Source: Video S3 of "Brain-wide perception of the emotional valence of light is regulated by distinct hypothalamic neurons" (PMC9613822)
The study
The authors expose larval zebrafish to light and dark, record behaviour and neuronal activity across the brain, and test what hypothalamic neurons that make corticotropin releasing factor (CRF) do in these responses, partly by ablating them.

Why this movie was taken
It is an example of the raw brain-wide recordings. A 6-7 dpf larva is held in low-melting agarose with its tail free and imaged by two-photon microscopy; a single z-plane is shown. Brain-wide recordings used larvae with the calcium sensor GCaMP6s in neuronal nuclei (HuC:H2B-GCaMP6s) and also in CRF neurons, which carry NTR-mCherry for ablation. Whether this larva is a control or ablated is not stated. False colour shows GCaMP6s signal, from dark blue (low, 96) to white (high, 2840). Blue light (455 nm LED, pulsed) alternates with dark, about 100 s each. Labels mark dark, light and tail movements. The counter runs 0 to 898, apparently seconds (about 15 min in all). No scale bar; orientation not stated.

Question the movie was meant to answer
How does neuronal activity in this plane relate to light, dark and tail movements, and where?

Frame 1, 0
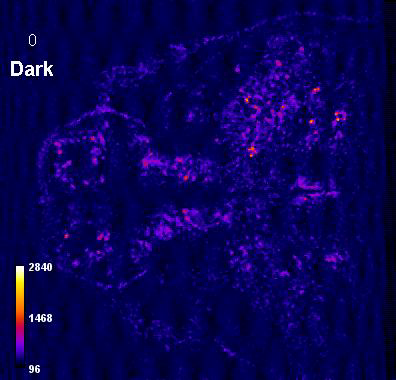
The brain of a young zebrafish larva is awake and apparently unparalysed here, with its head held and its tail free, so neural activity can be related to attempted swimming. When a neuron fires, calcium enters and spreads to its nucleus, where H2B-GCaMP6s brightens. This signal lags behind spikes and fades over seconds, so it reports bouts of activity rather than single impulses. Light reaches the brain through the eyes and, as known from other work, through deep-brain photoreceptors; hypothalamic and hindbrain circuits then help set arousal and drive the tail. Alternating blue light and dark will test which cells follow illumination, which follow movement, and, across the study, what CRF neurons contribute.

The head probably points toward the paired rings of cells, which resemble olfactory organs. Behind them, two bands flanking the midline are probably forebrain, and the broad cell fields further back probably midbrain or hindbrain. One side is more densely labelled, perhaps because the plane is tilted.

In this opening dark period, with no tail movement marked, most nuclei are dim and only scattered cells reach mid-scale or above. That suggests sparse ongoing activity, but a single frame cannot separate firing from strong sensor expression.

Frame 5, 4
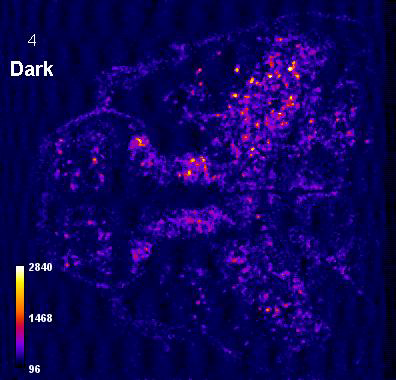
The brain becomes more active within the dark over the first four seconds of the recording, and most of this rise probably reflects real firing. Nuclei brighten together in both presumed forebrain bands, at their front ends and in the broad fields; the denser field gains about two-thirds and the sparser-side band about a third. The signal climbs over successive frames, as slow nuclear calcium would, while the olfactory-like rings keep nearly the same overall brightness. A slight settling of the head, visible as a change in the skin fold on the denser side, may reveal or hide some cells, but it would not be expected to brighten so many nuclei on both sides at once.

One isolated nucleus beside the dense field also stays in place while its signal roughly triples. Illumination is unchanged and no tail movement is marked, so neither explains the rise. The start of laser scanning may itself have aroused the fish, but that is a guess. The sparse activity inferred at clock 0 was therefore probably a brief starting point rather than the resting state.

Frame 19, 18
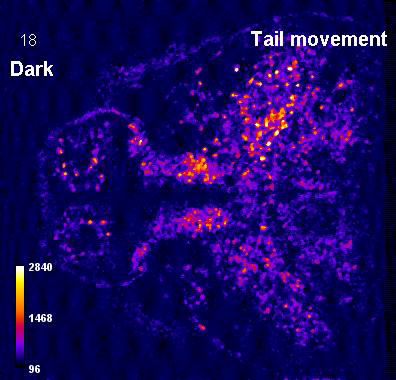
The brain enters a widespread bout of activity around a tail movement, with the fish still in the dark, so a change of light cannot be the trigger. Through clock 14 the pattern stays nearly steady; at 16, when movement is first marked, nuclei brighten in both presumed forebrain bands and in the fields behind them on both sides, and they remain bright at 18. The bands gain about half again. The steepest rise is in two small spots, mirror-image across the midline behind the bands, whose signal climbs about threefold or more at the same moment; they are probably matching neurons on the two sides. A cluster within the denser field also becomes very bright.

Such breadth suggests motor commands mixed with arousal and sensory feedback from the tail, but the slow nuclear signal cannot show which came first. The olfactory-like rings brighten modestly too, so sensory cells at the snout may be stirred by the movement, although slight tissue motion could also change them. The bands brighten in place, favouring real firing. The isolated nucleus was already near maximum by 6, so its rise was not tied to this movement.

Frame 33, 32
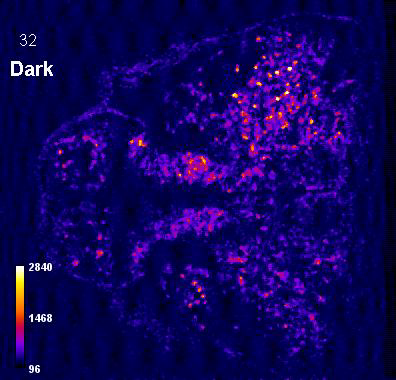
The brain-wide bout subsides as the tail movement ends after 24, still in darkness, which strengthens the link between this activity and movement rather than light. The denser field and both bands peak around 18–20 and are already weakening at 24, while movement is still marked. The two mirror-placed spots peak around 22–24, then fade at different speeds: the sparser-side spot halves by about 26, while the denser-side one is still well above its earlier level at 32. They are probably paired neurons sharing motor-related input, although nuclear calcium cannot show whether they command the tail or respond to it.

Calcium clearance after firing stops probably explains much of the decline, which reaches both forebrain bands and the fields behind them.

Several nuclei in the denser field stay near maximum, suggesting sustained firing or strong expression. A small lateral group on the sparser side, lying within the eye and so possibly retinal, instead climbs steadily through the bout and is still rising at 32, so not everything follows the movement.

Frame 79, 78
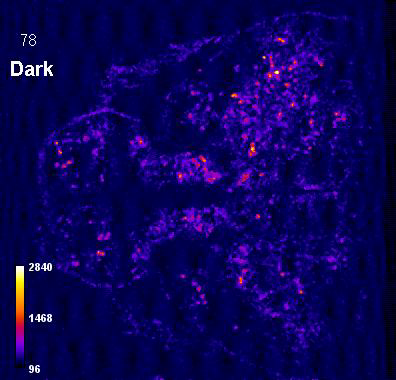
A second tail movement, again in the dark, recruits much of the same network, then the brain settles to its quietest state since the opening frame. At 46–48, when movement is marked, both presumed forebrain bands and the denser field brighten modestly, while the mirror-placed spots flare again, the sparser-side one nearly sevenfold. The pair is weak at 40 and has faded by about 60. This repetition at the same two positions strengthens the case for paired movement-related neurons.

From 56 to 78 the bands and lateral fields dim gradually. Nuclear calcium from the bout should clear within several seconds, so the longer decline suggests falling ongoing activity, perhaps lower arousal. The skin outline does not dim with them, which argues against bleaching. A few nuclei in the denser field stay bright, while the isolated one beside it has dimmed, arguing against strong expression alone there. The possible retinal group, bright at 40, is already fading before 46, so it does not follow movement.

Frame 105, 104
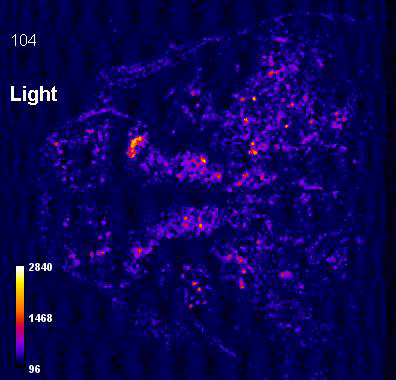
Light onset is followed within seconds by a focal response at the front of the presumed forebrain, not the brain-wide bout seen with movement. Through the remaining dark the network stays quiet, with cells flickering and no movement marked. Light comes on at 100; the cluster at the front of the denser-side band is already brighter in that frame and by 104 has more than doubled, with its brightest cells near the top of the scale. Its counterpart across the midline and a few nuclei in both bands rise far less, as does a small group flanking the midline behind them. LED leakage is unlikely, because the background stays dark.

These clusters lie where olfactory bulb or neighbouring forebrain would be, so light probably reaches them indirectly from the eyes or deep-brain photoreceptors. Elsewhere in the larval forebrain, anterior thalamic neurons receive retinal and pineal input and respond to light (PMC5670518). A nucleus in the denser field that stayed bright throughout the dark has lost more than half its signal by 104, so light may silence it. The head outline does not move with the switch, but only repetition at later onsets can confirm these responses. The mirror-placed spots stay inconspicuous, consistent with a link to movement.

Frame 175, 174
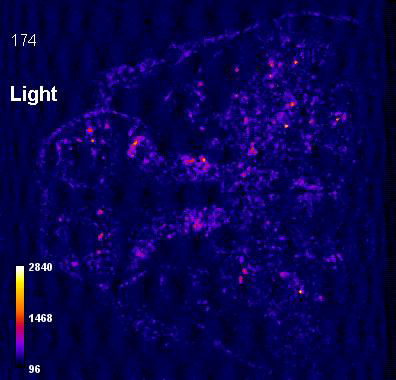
A third tail movement recruits the familiar widespread bout, this time in light, so the movement-linked network operates under both conditions. Around 112–120 both forebrain bands, the sparser-side front cluster and the fields behind them brighten, some of this rise beginning at 110, just before the label. Most of it has subsided by 128 and the brain is quiet again by 140–174 with the light still on. Light alone therefore does not sustain broad activity in this plane.

The denser-side front cluster, already bright before the marked movement, falls over about 30 s to a plateau that it then holds to 174, still above its level in the dark; its partner fades sooner. That fits a light response that adapts partly and then persists.

A compact group within the denser-side eye begins to rise at 108, is brightest at about 120 and fades over the next half-minute, whereas the matching group on the sparser side shows only a small, brief rise after light onset. Starting before the marked movement, it may be retinal and driven by light, though cranial sensory ganglia remain possible. The mirror-placed spots rise two- to threefold at 114, much less than in the dark bouts, so their link to movement holds but its strength varies.

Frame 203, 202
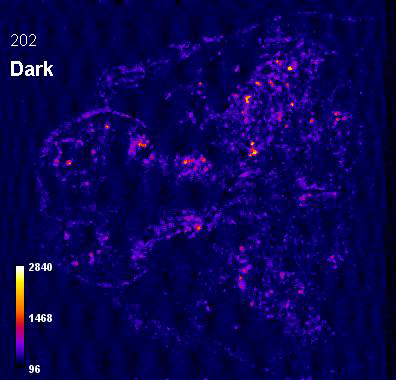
The switch to darkness is accompanied by a fast rise in the broad fields behind the forebrain, while the steady light before it produced only slow, local changes. From 174 to 196 a small group at the inner edge of the denser field fluctuates and strengthens, and a nucleus further out is bright by about 192; both began in light, so darkness did not start them.

At 202, within seconds of light-off, the inner-edge group is brighter still, and the outer part of the denser field has gained about a third over its level at 200, with a weaker rise on the sparser side. No tail movement is marked. Bilateral visual or arousal circuits are probably responding to light loss, which in other work raises larval swimming. A dominance of off-responses also fits the blue stimulus: in larval zebrafish, flashes of blue or green light evoke mostly off-responses in the major visual centres (PMC7955152). The head outline does not move at the switch, so real firing explains the change better than a new plane.

The denser-side front cluster holds its plateau through late light. It is still bright at 202, too soon after light-off for slow nuclear calcium to have cleared.

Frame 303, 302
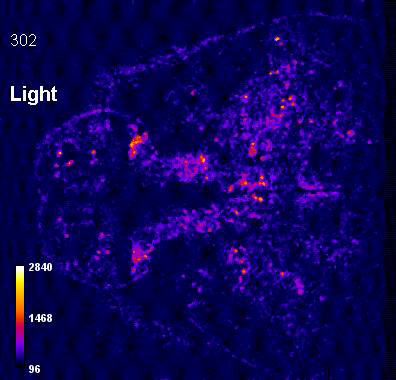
Light returns and the front of the presumed forebrain responds again, so its link to illumination now looks convincing. The denser-side front cluster loses half its light-period signal within about 8 s of light-off, reaches its floor by about 212 and stays low through the dark, then almost triples between 298 and 302, with a rise in its partner. This fits a sustained light response that decays in darkness.

This response is broader than the first: both bands brighten, and a bilateral group flanking the midline behind them joins in, perhaps thalamic or hypothalamic relay neurons. One of the mirror-placed spots also jumps at 302. No movement is marked between 284 and 302, but that jump suggests movement-related activity is beginning on top of the light response.

The broad fields peak at about 204–206 and fall back over the next 20–40 s, consistent with a temporary response to light loss. The inner-edge group follows a similar course, peaking near 212. One nucleus in the denser field, dim in the previous light, climbs after light-off, stays near maximum through the dark and drops by more than half by 302. Together with its loss at the first onset, this suggests that light suppresses it.

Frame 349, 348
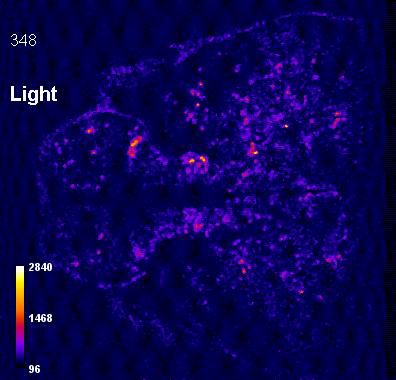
A fourth marked tail movement, at 304–310 in light, adds a short bout to the light response, and the brain then settles with the light still on. The mirror-placed spots flare strongly at 306, roughly tenfold over their level in the dark, then fade by about 314, which restores confidence in their link to movement. The forebrain bands and the fields behind them brighten too, especially the denser field, where a small group near the top of the scale has mostly faded by 324. The group flanking the midline was already bright at 302, so marked movement did not start its activity; by 324 it is weak, suggesting a transient onset response.

The denser-side front cluster peaks at about 308 and loses over half of its rise by 348, yet stays clearly above its dark level, while its partner dims further. This again fits an asymmetric light response that adapts partly.

Both compact groups within the eyes brighten only as the movement ends, peaking around 320; the denser-side group is still visible at 348. As in the first light period, they begin to climb about 8–12 s after light-on. They could be retinal neurons driven by light, or cells brought into view as the eyes turn.

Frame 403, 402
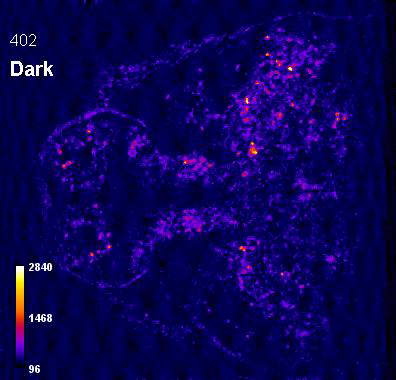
The switch to darkness again comes with a rise in the broad fields behind the forebrain, repeating the pattern at 202 and strengthening the case for a response to light loss, probably in visual or arousal circuits. Through the light no movement is marked and the bands change little, but separate nuclei in the denser field strengthen from 356 to 392. These are active in light, and by 402 they have started to dim. In the same frame the outer part of the field gains more than a third, the inner-edge group rises by almost half and a smaller field appears on the sparser side. Neighbouring cells thus move in opposite directions, which fits distinct light-active and darkness-responsive neurons.

The denser-side front cluster stays bright to 400 and has lost roughly half of its light-driven signal by 402. Withdrawal of light drive is the likely cause. The drop is faster than after the previous light-off, and scan-to-scan noise probably contributes. The head outline does not shift with the switch, so a change of focus is unlikely to mimic this response. The denser-side eye group has meanwhile faded gradually.

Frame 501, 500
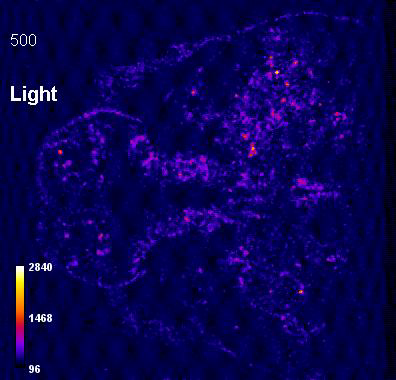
The response to darkness fades over tens of seconds while the dark continues, as it did in the previous dark period, supporting a temporary reaction to light loss rather than a lasting dark state. The outer part of the denser field peaks near 404, has lost most of its rise by about 420–430 and then drifts down slowly. No tail movement is marked, and the forebrain bands change little. The inner-edge group stays visible but also declines, losing about a third of its signal by the end of the dark, so it shares the response to light loss and is not independent of the switch.

Some cells do keep to darkness itself. One nucleus in the denser field, dim in late light, climbs to near maximum over about 15 s and stays there to the end of the dark, as it did in the earlier dark periods.

At 500 light has just returned. The denser-side front cluster, low all through the dark, is only slightly brighter, with slight rises near the midline behind the bands; slow nuclear calcium has not had time to build up. The dark-active nucleus is still bright at 500, as expected if its calcium has not yet cleared.

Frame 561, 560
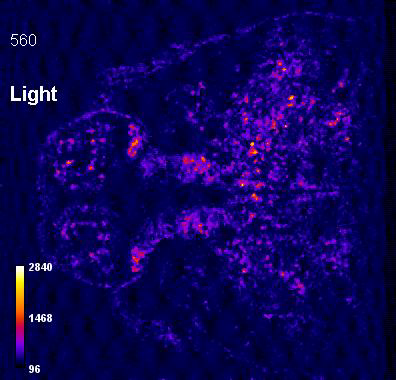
The forebrain's light response is now established: within 2 s of light-on the denser-side front cluster doubles, by 510–512 its brightest cells are near the top of the scale, its partner rises more weakly and the group flanking the midline lights up, as at the previous onset. The front cluster then adapts, losing over half of its rise by about 550 while staying above its dark level. The midline group fluctuates, weakening by 550–554 before brightening again. The dark-active nucleus in the denser field falls to a small fraction of its signal within about 12 s, again as if light suppressed it.

Both compact groups within the eyes also rise from about 508; the denser-side one peaks near 518. They have now brightened early in three light periods, here with no movement marked between 500 and 560. This favours light-driven cells, possibly retinal, over the cranial sensory ganglia suggested earlier.

At 560 both bands, the sparser-side front cluster and the broad fields brighten together, and the mirror-placed spots begin to rise. This resembles the start of a movement bout, although none is marked yet.

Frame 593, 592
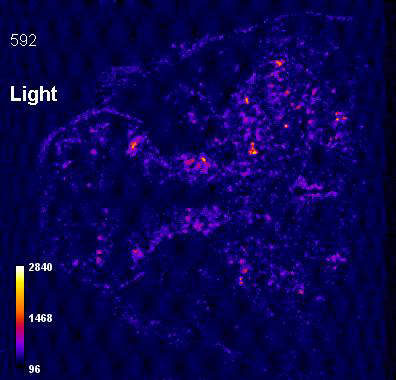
The broad activity seen at 560 now looks like the opening of a movement bout: tail movement is marked from 564 to 574, after the forebrain bands, the mirror-placed spots and the broad fields had already brightened. Because nuclear calcium lags behind firing, these neurons were probably active before the marked movement, as preparatory or arousal activity would be, though a late label could mimic that lead.

The bout is staggered. The mirror-placed spots peak at 562–564 and both bands at 562–566, the sparser side dimming by 572. The outer part of the denser field instead jumps at 566, by about 60% within one 2-s step, and fades by 588, with only a small change in the sparser-side field. These one-sided outer neurons may be later-recruited motor or sensory-feedback cells, or may have seen something move.

By 592 the brain is quieter. The denser-side front cluster barely changes through the bout and remains bright with the light on, whereas its partner rises with the movement. The inner-edge group also flares at 562, so movement drives it as well, and it then returns to its earlier level.

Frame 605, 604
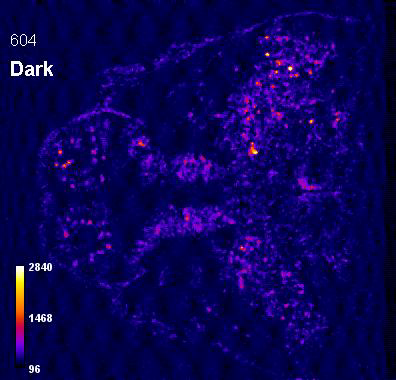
The brain responds to the loss of light for a third time. Activity is fairly steady through late light to 600, when darkness begins. By 602 the outer part of the denser field has gained more than a third and the sparser-side field is rising, while the forebrain bands look much as before; by 604 several outer nuclei reach the top of the scale. The snout and head outline stay in place across the switch, so real firing explains the change better than a focus artefact. No tail movement is marked, which fits visual or arousal circuits driven by light-off rather than motor feedback.

The denser-side front cluster is unchanged at 602 and clearly dimmer at 604, as expected when light drive is withdrawn and slow nuclear calcium begins to clear; its partner is weak by then. The inner-edge group, bright beforehand, strengthens by about a fifth, as it did at the earlier light-offs, so it is part of the darkness response. The dark-active nucleus in the denser field also brightens.

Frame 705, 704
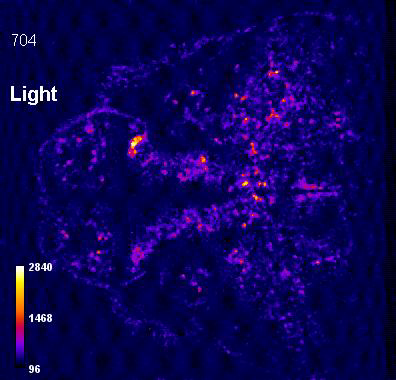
The forebrain's light response returns for a fourth time after another dark period in which activity gradually subsided. The outer part of the denser field has lost most of its rise by about 615–620 and is quiet by 654, matching the earlier fading responses to light loss. The inner-edge group declines over the same dark period, from its rise after light-off to its lowest level near the end. The denser-side front cluster is near its dark level by about 612, so its light drive ends at or soon after the switch.

Light comes on at 700. By 704 the front cluster has roughly tripled, its brightest cells near the top of the scale; its partner rises more weakly and both compact groups within the eyes begin to brighten. No movement is marked anywhere in this interval, which makes light the trigger.

The midline group also flares, although it had risen slightly from about 680 in darkness, so light probably recruits more cells into some ongoing activity. The dark-active nucleus, near maximum until 700, is starting to dim at 704.

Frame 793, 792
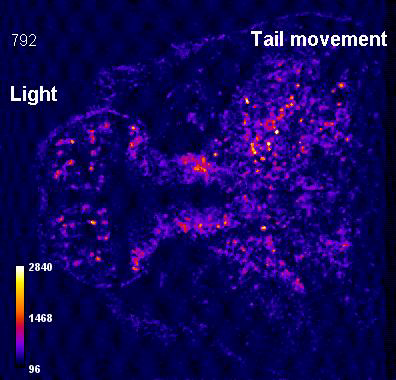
The forebrain's light response settles while the light stays on, and a tail movement then recruits the widespread network again. The denser-side front cluster is strongest at 704, loses about half of its rise by 748 and changes little from then to 776, so it adapts partly to steady light and then holds.

The groups within the eyes peak at about 712–720 and have largely faded by 748. With no movement marked between 700 and 788, this repeated early transient again favours light-driven cells over movement feedback. The midline group flickers, while an inner-edge nucleus stays bright.

Movement is marked from 790. Both bands and the fields behind them brighten in that frame, and the mirror-placed spots flare most of all, roughly five- to ninefold. The sparser-side front cluster, already slightly up at 788, almost doubles, whereas the denser-side one barely changes and the eye groups not at all. The two front clusters therefore differ: the denser-side cells follow light almost alone, while the partner follows movement as well. The olfactory-like rings also brighten by a third or more, perhaps because the movement stirs sensory cells at the snout, though slight tissue motion could contribute.

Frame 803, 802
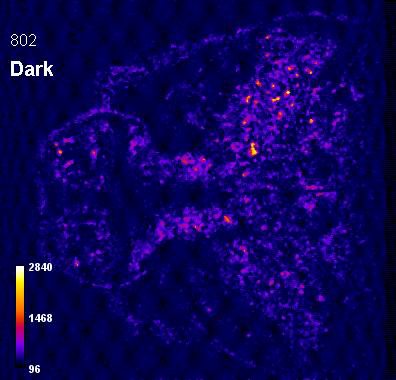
The brain passes from a movement bout in light to its response to darkness, and the two now partly separate. Both forebrain bands and the fields behind them stay active through 796 while movement is marked, then dim by 800 as darkness starts. By 802 the bands weaken further, yet the outer part of the denser field gains about a quarter and the sparser-side field extends outward. This fourth such rise, with no movement marked, fits visual or arousal neurons driven by light loss rather than a leftover of the bout.

The mirror-placed spots behind the bands remain bright through 794–796 and have lost most of their signal by 800. They sit at the same positions as the pair seen with earlier movements, so they are very probably the same neurons and their link to movement is strengthened.

The denser-side front cluster loses about half of its light-driven signal by 802, probably because light drive has ended, while its partner fades mainly with the bout. The inner-edge group is raised by the movement and climbs further at 800–802, so it appears to respond to both movement and light loss.

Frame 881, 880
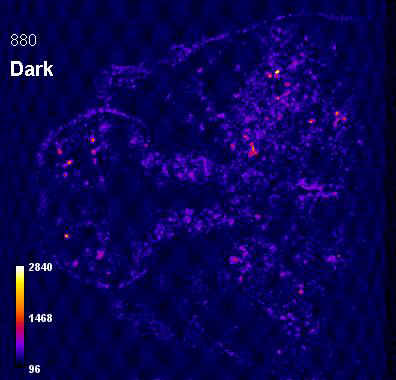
The brain's reaction to light loss fades for a fourth time, and a tail movement well into the dark then briefly reactivates the network. The outer part of the denser field peaks near 804 and is close to its floor by about 830, as is the sparser-side field. Movement is marked from 846 to 856, about 46 s after light-off, so the bout is not a direct reaction to the switch. Both forebrain bands and the fields behind them brighten from 844–846, and the outer nuclei of the denser field follow later, peaking near 854. By 868 most have dimmed, and by 880 the brain is quiet. The denser-side front cluster does not flare, but its partner rises by more than half and fades by 856, again separating light-linked from movement-linked cells.

The mirror-placed spots reach near the top of the scale, the sparser-side one at 848–850 and the denser-side one at 852–854; both are dim at 840 and largely faded by 868. They are the same positions as before, now active with every marked movement. The inner-edge group, raised after light-off and declining since, rises again at 846 and ends well below its level at 802.

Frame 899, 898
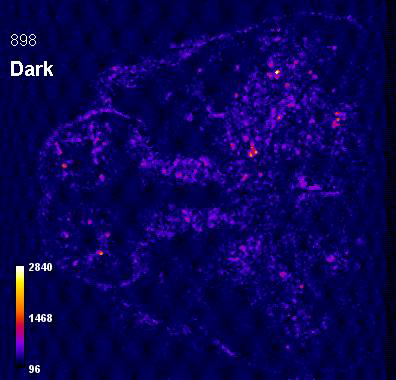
The brain stays in its quiet dark state to the end of the recording, about 98 s after light-off, with no tail movement marked and only flicker between neighbouring frames. Both forebrain bands, the front clusters and the broad fields remain dim, so neither the last movement bout nor the darkness itself sustains widespread activity here. One outer nucleus of the denser field stays near maximum. It has been bright in every dark period and dim in every light one, so it probably fires steadily in darkness rather than merely carrying strong sensor. The inner-edge group remains visible at a low, steady level.

Across the movie, this plane therefore probably contains a light-linked front cluster, broad fields that react temporarily to light loss, a few cells that stay active as long as darkness lasts, and bands and a mirror pair recruited with movement. Some cells combine these inputs: the inner-edge group responds to movement and light loss, and the sparser-side front cluster to light and movement. CRF neurons cannot be identified in this signal, so their contribution must come from comparing control and ablated larvae.

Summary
The larval brain combines sensory drive, arousal and motor activity, which nuclear GCaMP6s reports as slow calcium rises rather than single spikes. In this plane, light-linked and movement-linked activity partly separate. A cluster at the front of the presumed forebrain roughly doubled or more within 4 s of each light onset (100, 300, 500 and 700), with a weaker rise in its partner across the midline. Each time it adapted to a plateau over tens of seconds, held it until light-off, then fell to a dark floor within about 15 s. Small groups within the eyes, possibly retinal, peaked about 20 s into each light period, less consistently on the sparser side. Each switch to dark (200, 400, 600 and 800) was followed within 2 s by a rise in the broad fields behind the forebrain, probably visual or arousal neurons, most of which faded over 20–40 s. A few cells instead stayed active for the whole of each dark period. Seven marked tail movements brought a shorter, wider bout in both forebrain bands and the fields behind them, in darkness (16–24, 46–48, 846–856) and in light (112–120, 304–310, 564–574, 790–796). Two mirror-placed spots behind the bands rose with all seven. The recording ended in quiet darkness at 898.

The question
The movie answers much of it for this plane. Light is most clearly tied to the denser-side front cluster (104, 302, 510, 704), light loss to the broad fields (202, 402, 602–604, 802), and movement to the mirror-placed spots, both forebrain bands and the fields behind them (16–18, 48, 306, 562–564, 790, 848). Frames 602 and 848 are the most telling: at 602 the outer fields brighten before the bands change, with no movement, and at 848 a bout in darkness leaves the denser-side front cluster quiet. The head outline stays in place across the light switches, so plane shifts do not explain the responses, although small depth changes during movements cannot be excluded. Regions are inferred, one larva is shown, and its ablation status is unstated, so the role of CRF neurons is not answered.

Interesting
First, the two front clusters differ. The denser-side one followed light almost alone, whereas its partner responded more weakly to light but rose about 1.5- to twofold with movements outside the confounded onset at 300. Tilt or uneven illumination might explain the weaker light response, but not easily the added movement response, so the plane may cut different cells on each side or the pathway may be lateralised. Lateralised light responses are known in the larval habenula (PMC5670518). Confidence is high in the difference and low in lateralisation. Full-volume imaging, with the fish reversed relative to the LED and with the eyes removed, would test this.

Second, the mirror-placed spots rose with every marked movement, weakest at 112–120, and stayed low through the light switches themselves. They may be paired motor-related neurons. Confidence is high in the link and low in its direction. In several bouts some activity began one or two frames (2–4 s) before the label, most clearly at 560, which could be preparation or a late label. Faster imaging with synchronised tail video, then targeted ablation, would settle the order and the role.

Third, some nuclei are active only in darkness or only in light. One in the denser field was near maximum in all five dark periods and fell to a small fraction in all four light ones. Of 212 bright nuclei sampled, about 25 were brighter in every later dark period than in any light period, and a similar number showed the reverse. They may carry a lasting light or dark signal. Confidence is moderate to high for the pattern in this fish; longer dark periods and graded light would test whether they encode light level.

